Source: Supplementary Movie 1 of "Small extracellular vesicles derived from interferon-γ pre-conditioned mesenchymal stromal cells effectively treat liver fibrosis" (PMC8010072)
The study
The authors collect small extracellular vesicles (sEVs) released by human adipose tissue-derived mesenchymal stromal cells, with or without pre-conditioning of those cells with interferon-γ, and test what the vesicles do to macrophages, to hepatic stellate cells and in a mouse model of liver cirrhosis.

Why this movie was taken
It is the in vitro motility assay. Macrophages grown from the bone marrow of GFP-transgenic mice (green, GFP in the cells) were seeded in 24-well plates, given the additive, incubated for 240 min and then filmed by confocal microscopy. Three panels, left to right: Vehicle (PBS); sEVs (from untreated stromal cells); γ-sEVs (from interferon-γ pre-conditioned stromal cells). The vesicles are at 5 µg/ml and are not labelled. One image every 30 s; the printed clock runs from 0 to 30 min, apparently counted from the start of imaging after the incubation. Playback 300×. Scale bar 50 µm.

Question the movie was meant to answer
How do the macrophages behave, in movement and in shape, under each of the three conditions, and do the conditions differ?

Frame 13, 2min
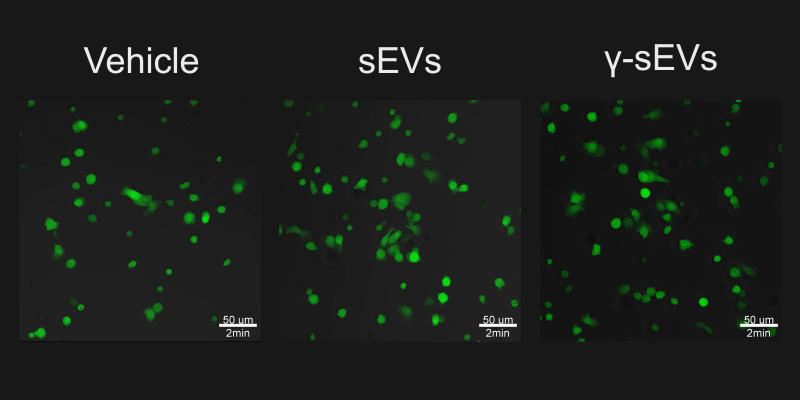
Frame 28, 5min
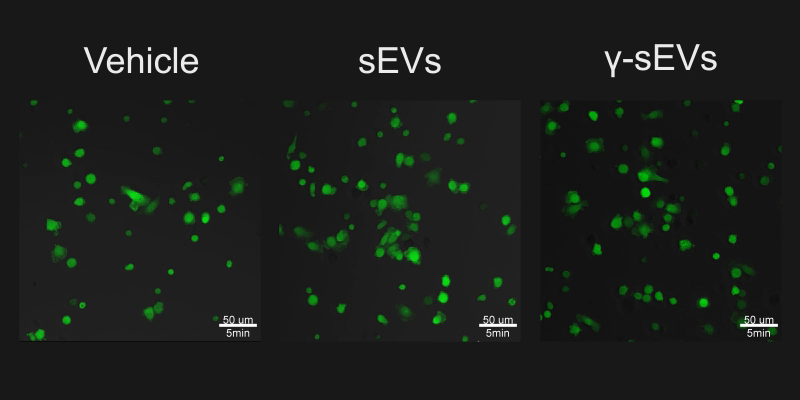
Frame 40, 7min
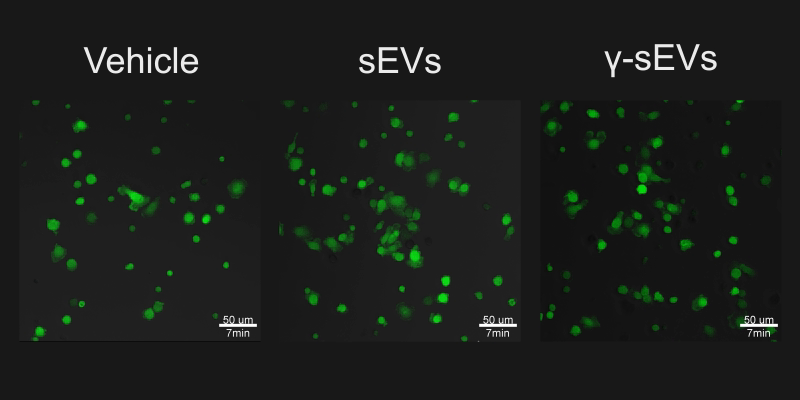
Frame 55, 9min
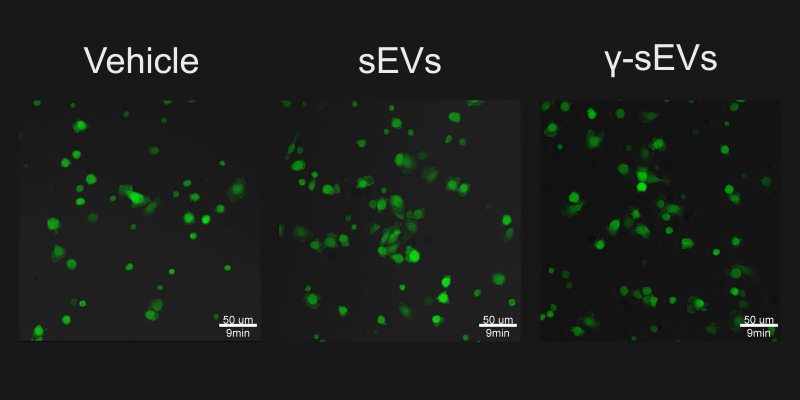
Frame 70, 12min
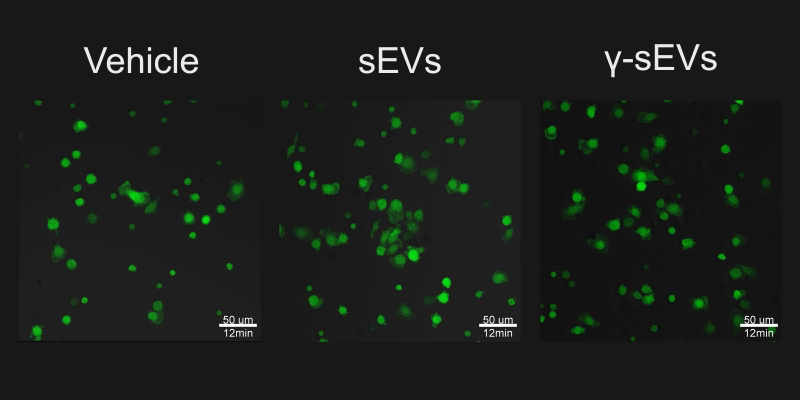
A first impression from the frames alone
Near-synchronous wave of skirt formation a few minutes after imaging starts, partly reversed later. At 0-2 min these macrophages are compact. Between about 4 and 7 min several of them, in two separate wells, gain thin skirts at almost the same time. Two or three vehicle cells also ruffle in this window. The γ-sEV corner cell then loses its skirt by about 14-15 min and stays compact to the end. Independent lamellar cycles should not line up across wells. Inference: the common event is the start of imaging, so blue light, cooling or medium disturbance may trigger transient actin-driven spreading. A slow focus shift toward the substrate could also reveal lamellae that were already there. Either reading would affect any shape or liveliness score taken over the whole film, and vesicles might change the response to the disturbance rather than resting motility.

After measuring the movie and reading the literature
Some macrophages spread soon after filming starts
In the vehicle and plain-vesicle wells, about a third of tracked macrophages enlarge within the first five minutes of filming and almost none shrink, while the interferon-vesicle well expands later and without clear synchrony; the cause is untested.

What is missing comes first. There is no dark start, temperature record, light series, z-stack or second field, so why the cells spread cannot be tested here.

What is seen is narrower than the first reader's wave. In the first five minutes of filming 9 of 28 tracked vehicle macrophages grow by more than 15% and none shrink; in the plain-vesicle well 15 of 37 grow and 2 shrink. Later bins show no significant bias, and shifting each cell's changes in time rarely reproduces the early rise (p=0.0036 and 0.0002). Other cut-offs agree. In the γ-sEV well 9 of 38 grow and 4 shrink, which is not significant; its field area rises as much as vehicle's but with a half-rise near 10 min instead of 3. So early growth is present in vehicle and sEV, and is not aligned with γ-sEV. Most tracked cells in each well do not grow early, and in vehicle only about 5-6 of the 9 counted cells are plain skirts by eye.

The named sEV cells behave as described. The γ-sEV corner cell does not: it is compact throughout, and its skirted neighbours keep ruffling. Reversal is weak: field area falls back by 21-70%, but only 4/9, 6/15 and 8/9 early risers lose more than half of their gain, and mean area of tracked cells does not fall significantly.

Protrusions are one-sided and change shape, which favours living edges over a focus halo. Yet cells chosen only for staying in place also grow in vehicle (7/15) and sEV (8/14), so the film holds no clean focus control. I put real spreading at about 75% and a start-of-imaging or transfer trigger at about 50%. Vehicle spreads, so vesicles are not required. Movie 2 is compatible but confounded by bead addition and changing contrast.

The paper shows it without timing it. Fig. 2a insets catch a skirt between 1 and 7 min in one cell of each condition, vehicle included; the text says most vehicle cells did not move. No supplementary figure covers the assay. Whether the vesicle contrast depends on when the 2-min score is taken is open: my comparisons by time do not survive correction.

The nearest known result I opened is that moderate blue light speeds up PC3 cells (PMC8718804). What is left is a small methodological caution: film after a settling period, and compare dark-started, warmed wells with a z-stack.

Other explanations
1. Focus drift uncovering existing lamellae (about 20%). Against: gained pixels in early risers are one-sided (resultant length 0.53-0.87 vehicle, 0.16-0.93 sEV, 0.36-0.67 γ-sEV; 0 = even halo; neighbours and few pixels inflate it); some cells in the same field do not change; edges of stable cells stay sharp (n=5/2/3, preselected for stable area). FOR, and against me: when control cells are chosen only for staying in place, 7/15 vehicle and 8/14 sEV cells still grow >15% (6/15 and 6/14 within 10%; γ-sEV 3/14 grow, 10/14 within 10%), so no clean focus control exists; γ-sEV sharpness falls about 13% and its bright core up to about 20%.
2. Independent lamellar cycles (about 20%; favoured for γ-sEV). Against in vehicle and sEV: sign counts and shift null.
3. Continued post-seeding spreading (about 5%): seeded about 4.5 h earlier; would not be expected to stop at 7-9 min.
4. Compression (about 5%): first frames are blockier. Background green excess is flat, but pale still cells for this control are too few: 1, 1 and 5, with ratios 1.38, 1.19 and 0.93-1.60.
5. Vesicle effect: cannot be the sole cause because vehicle does it; sEV size and γ-sEV delay could be vesicles or field differences (n=1 field each).

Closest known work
Nearest opened: PMC8718804 (passages). Same: GFP-excitation light changes cell motility (27-56 mW/cm2 increases it, high light reduces it). Differs: PC3 cancer cells, speed over 24 h. What is left as new: only an early, minutes-scale growth bias of bone-marrow macrophages in two single fields, trigger unknown.
PMC8010072 (source; passages): same cells; shows skirts in Fig. 2a, not their timing.
PMC3410878 (passages): 500 µM H2O2 gives wider, more persistent protrusions in PtK1 epithelial cells; no light, another cell.
PMC4342038 (passages): ruffles in resting aquaporin-1-null macrophages; no imaging-onset response.
Search hits not opened: PMC11288189, PMC12738901. My searches found no paper on macrophage spreading at imaging onset; they cover titles and abstracts only.

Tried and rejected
Wave shared by all wells at 4-7 min: rejected, γ-sEV 9:4 of 38 and half-rise about 10 min. γ-sEV corner-cell story: not found. My earlier wording that wells differ least at start-up, and at 28 min only: withdrawn, because γ-sEV already differs at 10 min (p=0.027) and nothing survives correction. General reversal: narrowed, 4/9, 6/15, 8/9 early risers. Stable-area cells as focus control: circular, and the position-only choice did not give a clean control. Time-reversed half-rise: fewer gains in vehicle and sEV (5 vs 11, 14 vs 25), similar in γ-sEV (17 vs 20). Movie 2 fixed threshold: inflated by contrast. My index is (A+C-2B)/A; the printed formula differs, so values are not comparable with Fig. 2b.

